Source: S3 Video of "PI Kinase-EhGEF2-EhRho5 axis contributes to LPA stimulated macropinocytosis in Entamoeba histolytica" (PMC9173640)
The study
The authors examine the Rho-family GTPase EhRho5 in trophozoites of this human parasite, and ask whether and how it takes part in macropinocytosis and in the response to LPA (lysophosphatidic acid), a lipid found in host blood.

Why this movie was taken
It is one of a pair of FRAP movies, this one bleaching a patch of endomembrane (the paper also says vesicles), the other the plasma membrane. Live trophozoites express GFP-EhRho5 (tetracycline-inducible), shown in greyscale; brightness reports where the GFP-tagged protein is. Two panels, different cells: left, "SS", serum-starved without LPA; right, "LPA", serum-starved then given 15 µM LPA for 15 min. A spot was bleached with the laser at 90–100% power; the yellow circle seen in the last frame presumably marks it (not stated). Confocal, one image every 1.6 s; the printed clock runs from 0 to 30 s over 20 frames. The yellow scale bar is probably 10 µm, as in the matching figure; the movie caption does not say.

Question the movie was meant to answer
After bleaching at an endomembrane, does GFP-EhRho5 fluorescence return, how fast, and does this differ with and without LPA?

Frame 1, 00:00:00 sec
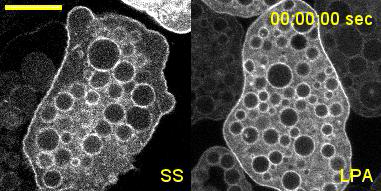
Each trophozoite is a motile amoeba packed with vacuoles, which in this parasite include macropinosomes, phagosomes and later digestive compartments; this marker alone cannot tell them apart. EhRho5 is probably a molecular switch like other Rho GTPases, held on membranes by a C-terminal lipid and able to cycle between GDP- and GTP-bound forms. In other cells, such proteins can also leave the membrane for a soluble pool, often with the help of RhoGDI; this parasite has a putative RhoGDI (PMC13327543), though nothing here shows it acting on EhRho5.

In both cells, GFP-EhRho5 outlines the plasma membrane and many vacuoles, with a diffuse signal between them that probably combines soluble protein and unresolved small vesicles. The vacuole lumens are much darker than their rims, as expected if most of the protein sits on the cytosolic face. They are not as black as the medium, so they either hold some fluorescence or collect light from above and below. The starved cell has rounded, vacuole-poor protrusions, probably pseudopods or blebs, while the LPA-treated cell is smoother and crowded with vacuoles, but one cell per condition cannot assign that difference to LPA. Neighbours differ widely in brightness, probably from uneven expression.

Bleaching an endomembrane asks how quickly its EhRho5 is replaced: by exchange with cytosol, by diffusion along the same membrane, or by vesicle fusion. No bleached patch is evident yet, so this frame serves as the starting distribution.

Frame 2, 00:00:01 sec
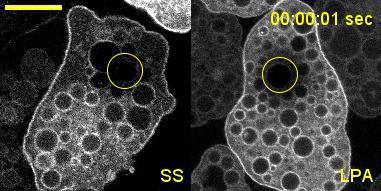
The laser has destroyed GFP fluorescence on the targeted vacuole of each trophozoite, while the EhRho5 protein itself probably remains there in unlabelled form. The circle appears with the dark patch and surrounds that vacuole, confirming that it marks the bleach site. Only a faint rim remains, about a tenth of its starting brightness in the starved cell and a fifth in the LPA-treated cell, and one frame cannot separate incomplete bleaching from early return.

Loss extends well beyond the circle, and each cell loses roughly a quarter of its in-focus GFP, so there is less protein left to refill the target. Stray laser light probably contributes, as may soluble GFP-EhRho5 diffusing through the beam during bleaching. The starved cell is hit more widely: cytoplasm about 4–6 µm from the target centre loses about two thirds of its signal, against less than half in the LPA-treated cell. Lumens near each target turn from grey to nearly black, so they too lose fluorescence.

In the starved cell, the large adjoining vacuole has lost its rim nearest the target but keeps the arc on its far side. EhRho5 has therefore not evened out around that membrane yet, so lateral diffusion was not fast enough to erase the difference by this image. Any refilling must draw on more distant cytosol or membranes. No LPA effect can be judged yet.

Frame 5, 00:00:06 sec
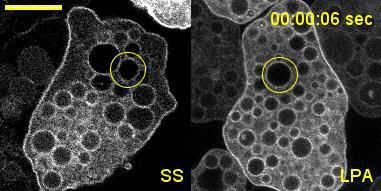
Both vacuoles are regaining GFP-EhRho5 within seconds. A faint rim is visible by about 3 s and is a nearly complete ring by 6 s. The target vacuole appears to be a closed compartment bleached around its whole visible rim, so lateral diffusion has little bright membrane to draw on, unless some survived above or below the focal plane.

The rim returns around the circumference rather than spreading from one side, and the surrounding cytoplasm and nearby vacuole outlines brighten too. The half-bleached vacuole beside the starved target is a second test: its near arc refills while its far arc holds, so total signal on the rim rises. Spreading along that membrane alone would only share out what was left. This favours soluble GFP-EhRho5 diffusing in from unbleached regions and binding the membrane, while bleached molecules leave. No vesicle is seen fusing with either target, although vesicles too small to resolve could contribute.

By 6 s each rim is already nearly as bright relative to its nearby cytoplasm as before bleaching. Both rims remain dimmer than those of many distant vacuoles because that cytoplasm is itself still depleted. Exchange at the membrane is therefore rapid with and without LPA; different bleach depth and spread prevent comparing rates by eye.

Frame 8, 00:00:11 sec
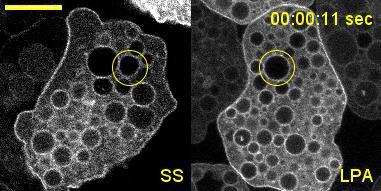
EhRho5 keeps returning to both target vacuoles, but more slowly than in the first seconds: each rim is now a more continuous ring, with only a modest gain since 6 s. The circle moves with each vacuole, so the same compartment is being followed as the cytoplasm streams. No visible vacuole fuses with either target, which still favours exchange with cytosol.

The target lumens and those of nearby vacuoles remain blacker than the grey lumens farther away. In the starved cell, the large adjoining vacuole has regained most of its rim, yet its lumen has stayed nearly black since the bleach. Light leaking in from out-of-focus cytoplasm should have returned with that cytoplasm, so distant lumens more likely hold trapped fluorescence, perhaps GFP from degraded protein or naturally fluorescent contents, that cannot be replaced across the membrane. The black lumens also give no sign of mixing with unbleached contents, which again argues against fusion.

The starved cell pushes out a rounded protrusion from its flank between 8 and 9 s, far from the target. That speed, and its dim, vacuole-free interior, suggest a pressure-driven bleb. EhRho5 outlines it at once, probably carried with the plasma membrane. The LPA-treated cell also changes shape, bulging below a new notch, so both cells remain motile after bleaching.

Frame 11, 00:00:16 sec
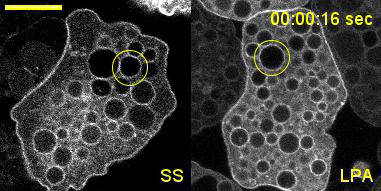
EhRho5 has nearly levelled off on the LPA-treated target but is still returning to the starved one. Between 9–11 s and 14–16 s the starved rim brightens by about a fifth, the LPA-treated rim by under a tenth. Each rim now follows its nearby cytoplasm, keeping a roughly steady brightness relative to it, so membrane exchange is probably quick in both cells. The slower refilling in the starved cell then reflects delivery of unbleached protein across the larger depleted region, rather than weaker membrane exchange or an absence of LPA. The LPA-treated rim now looks similar to many unbleached vacuoles in its cell.

Fusion still looks unnecessary for this recovery. In the LPA-treated cell, a large vacuole and its neighbour touch by 14 s yet remain separate at 16 s; their bright contact probably reflects two EhRho5-coated membranes lying together. Other vacuoles appear or fade as they stream, probably by crossing the focal plane.

The starved cell's flank bleb loses its separate outline between 12 and 14 s, as the notch above it fills with vacuole-poor cytoplasm. This probably reflects pressure-driven expansion of the adjacent edge, with EhRho5 outlining the merged front throughout. The opposite lower flank draws in by about 2–3 µm with a crinkled edge, probably a retracting rear. The LPA-treated cell keeps its notch and lower bulge.

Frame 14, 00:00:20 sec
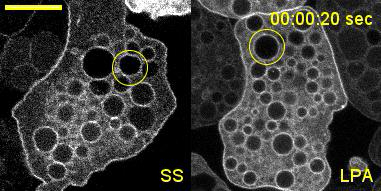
EhRho5 on both target vacuoles is holding near its plateau: each rim stays continuous, with no clear gain since 16 s. Rims that stay sharp while their vacuoles move suggest continuing membrane association, though a steady signal cannot show how fast molecules still exchange. No fusion with either target is seen. The small vacuole sharpening below the LPA-treated target probably moves into focus.

The main change is motility. The starved cell's upper protrusion lengthens beyond the field by 17 s, then widens sharply between 19 and 20 s. EhRho5 continues to outline its visible sides, while the dim interior excludes large vacuoles, as expected if pressure drives fluid cytoplasm forward ahead of them. The target vacuole stays behind in the cell body.

In the LPA-treated cell, vacuoles, including the target, stream toward the upper end as its flank bulges there by 20 s and the lower bulge shrinks. This probably reflects cytoplasm being pushed toward a new front, but one cell cannot link it to LPA.

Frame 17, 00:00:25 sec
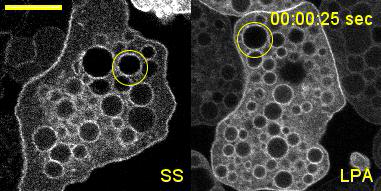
EhRho5 on the LPA-treated target holds its balance, while the starved rim edges upward by no more than about a tenth since 20 s, close to frame-to-frame scatter. The starved target's surroundings have brightened slightly too, as expected if the cytoplasm is still slowly evening out across the cell. The LPA-treated target moves into the cell's upper corner with its rim intact and presses against neighbours without visibly fusing. Its lumen stays much darker than most others, so no bright contents have visibly mixed in. The starved target barely moves, so cytoplasmic streaming does not seem necessary to maintain the signal.

Between 20 and 22 s, the starved cell's lower end expands out of the field as vacuole-poor cytoplasm fills the former indentation. EhRho5 outlines this edge too, and the abrupt filling again suggests pressure-driven protrusion. By 25 s, a thin EhRho5-lined crescent lies beside its large adjoining vacuole, possibly a flattened compartment coming into focus.

In the LPA-treated cell, a faint shading present at 20 s becomes a dark, soft-edged body at 22 s and enlarges to about 4–5 µm by 25 s without a distinct EhRho5 rim. Vacuoles of this size normally show a bright rim here, so the nucleus drifting into focus is likelier than a vacuole; gradual darkening argues against sudden fusion.

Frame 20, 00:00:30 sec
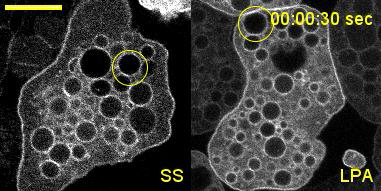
EhRho5 holds its new balance on both target vacuoles through the end of the movie: neither rim gains clearly after 25 s. Recovery was half complete about 3 s after bleaching in the LPA-treated cell and about 5–6 s in the starved cell. The rims end at roughly 70–75% of their starting brightness, but each cell as a whole kept only about 72–77% of its in-focus GFP. Nearly all the EhRho5 on these vacuoles therefore appears replaceable, with little sign of a large immobile fraction. This fits exchange with a soluble pool. The starved cell's slower return matches its wider bleach, so no LPA effect can be claimed from one cell each.

The LPA-treated target has been carried about 10 µm since the start, up against the cell's edge, where its EhRho5-lined rim stays distinct and no fusion is seen. The dark body keeps growing, to about 5 µm across, and becomes heart-shaped, indented where vacuoles crowd it. Its lower edge sharpens without a bright rim. Similar dark, rimless bodies dented by vacuoles occur in other EhRho5-expressing cells filmed in this study, so this is probably the nucleus, from which EhRho5 is excluded. Beside it, a bright patch resolves into a small ring with clustered membranes, probably vesicles entering focus.

In the starved cell, the crescent widens into a half-moon against the large vacuole, either swelling or presenting a wider section.

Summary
EhRho5 coats the plasma membrane and most vacuoles of these trophozoites, with a diffuse signal between them that probably includes soluble protein. At about 1 s the laser removes most GFP-EhRho5 fluorescence from one vacuole in each cell, dims its surroundings, and costs each cell roughly a quarter of its in-focus GFP. Faint rims return by about 3 s and nearly complete rings by 6 s. The LPA-treated rim changes little after about 11–14 s; the starved rim gains until about 16 s, then at most slowly. The rims refill around their whole circumference without visible fusion, and a half-bleached neighbour gains total signal rather than only spreading what was left. By about 6 s each rim is nearly back to its starting brightness relative to nearby cytoplasm. This favours exchange, with unbleached EhRho5 arriving from the cytosol as bleached molecules leave, and later gains limited by how fast the cytoplasm refills. Unresolved vesicles or membrane outside the focal plane could contribute. As in other Rho GTPases, a RhoGDI might maintain the soluble pool; the parasite has a putative one (PMC13327543), but its action is not shown here.

Both cells keep moving. The starved cell expands vacuole-poor protrusions at 8–9 s and 19–20 s and at its lower end by 22 s, probably driven by pressure, while its lower flank draws in. The LPA-treated cell carries its target vacuole about 10 µm to its upper edge by 30 s. EhRho5 stays on both target rims throughout.

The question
Yes, GFP-EhRho5 returns to the bleached endomembrane in both cells. The 0 s and 1 s frames show the loss and 3–6 s the rapid return. Recovery is half complete about 3 s after bleaching with LPA and about 5–6 s without. The rims end at about 70–75% of their starting brightness, close to the share of GFP each cell has left, so there is little sign of a large immobile fraction.

The movie answers the question partly: return and approximate speed are clear, but the LPA comparison is unresolved. The starved cell was bleached over a wider area, and its rim lags along with its surrounding cytoplasm, so the slower return need not reflect LPA. Another LPA-pretreated cell, the DMSO control in a companion movie, is still brightening well after 15 s, which shows how much single cells vary. Replicate intensity curves, corrected for background, bleach area and loss of total GFP, are needed. Recovery also cannot show whether EhRho5 is GTP-bound.

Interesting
1. The target lumens, and some nearby ones, stay nearly black while rims and cytoplasm recover; the starved cell's large adjoining vacuole regains its full rim but not its lumen signal. Distant lumens therefore probably hold trapped fluorescence, such as GFP from degraded EhRho5 or naturally fluorescent contents. Confidence is moderate. Bleaching a lumen alone in z-stacks, imaging cells without GFP and blotting for free GFP would test this. The black lumens also show no visible content mixing with unbleached vacuoles.

2. EhRho5 outlines the starved cell's fast protrusions as soon as they are seen (8–9 s, 19–20 s), while large vacuoles stay behind. It probably arrives with the plasma membrane rather than being recruited; confidence is moderate. Co-imaging a membrane dye and F-actin, with myosin II inhibition, would test both this and blebbing.

3. A dark body without an EhRho5 rim comes into focus in the LPA-treated cell from 20–22 s and reaches about 5 µm by 30 s. Similar rimless bodies, dented by vacuoles, occur in other EhRho5-expressing cells of the study, with or without LPA, so it is probably the nucleus; confidence is moderate. If so, "soluble" EhRho5 is largely excluded, perhaps because it sits in larger complexes. Live DNA staining, a fluid-phase tracer and free GFP would test this.

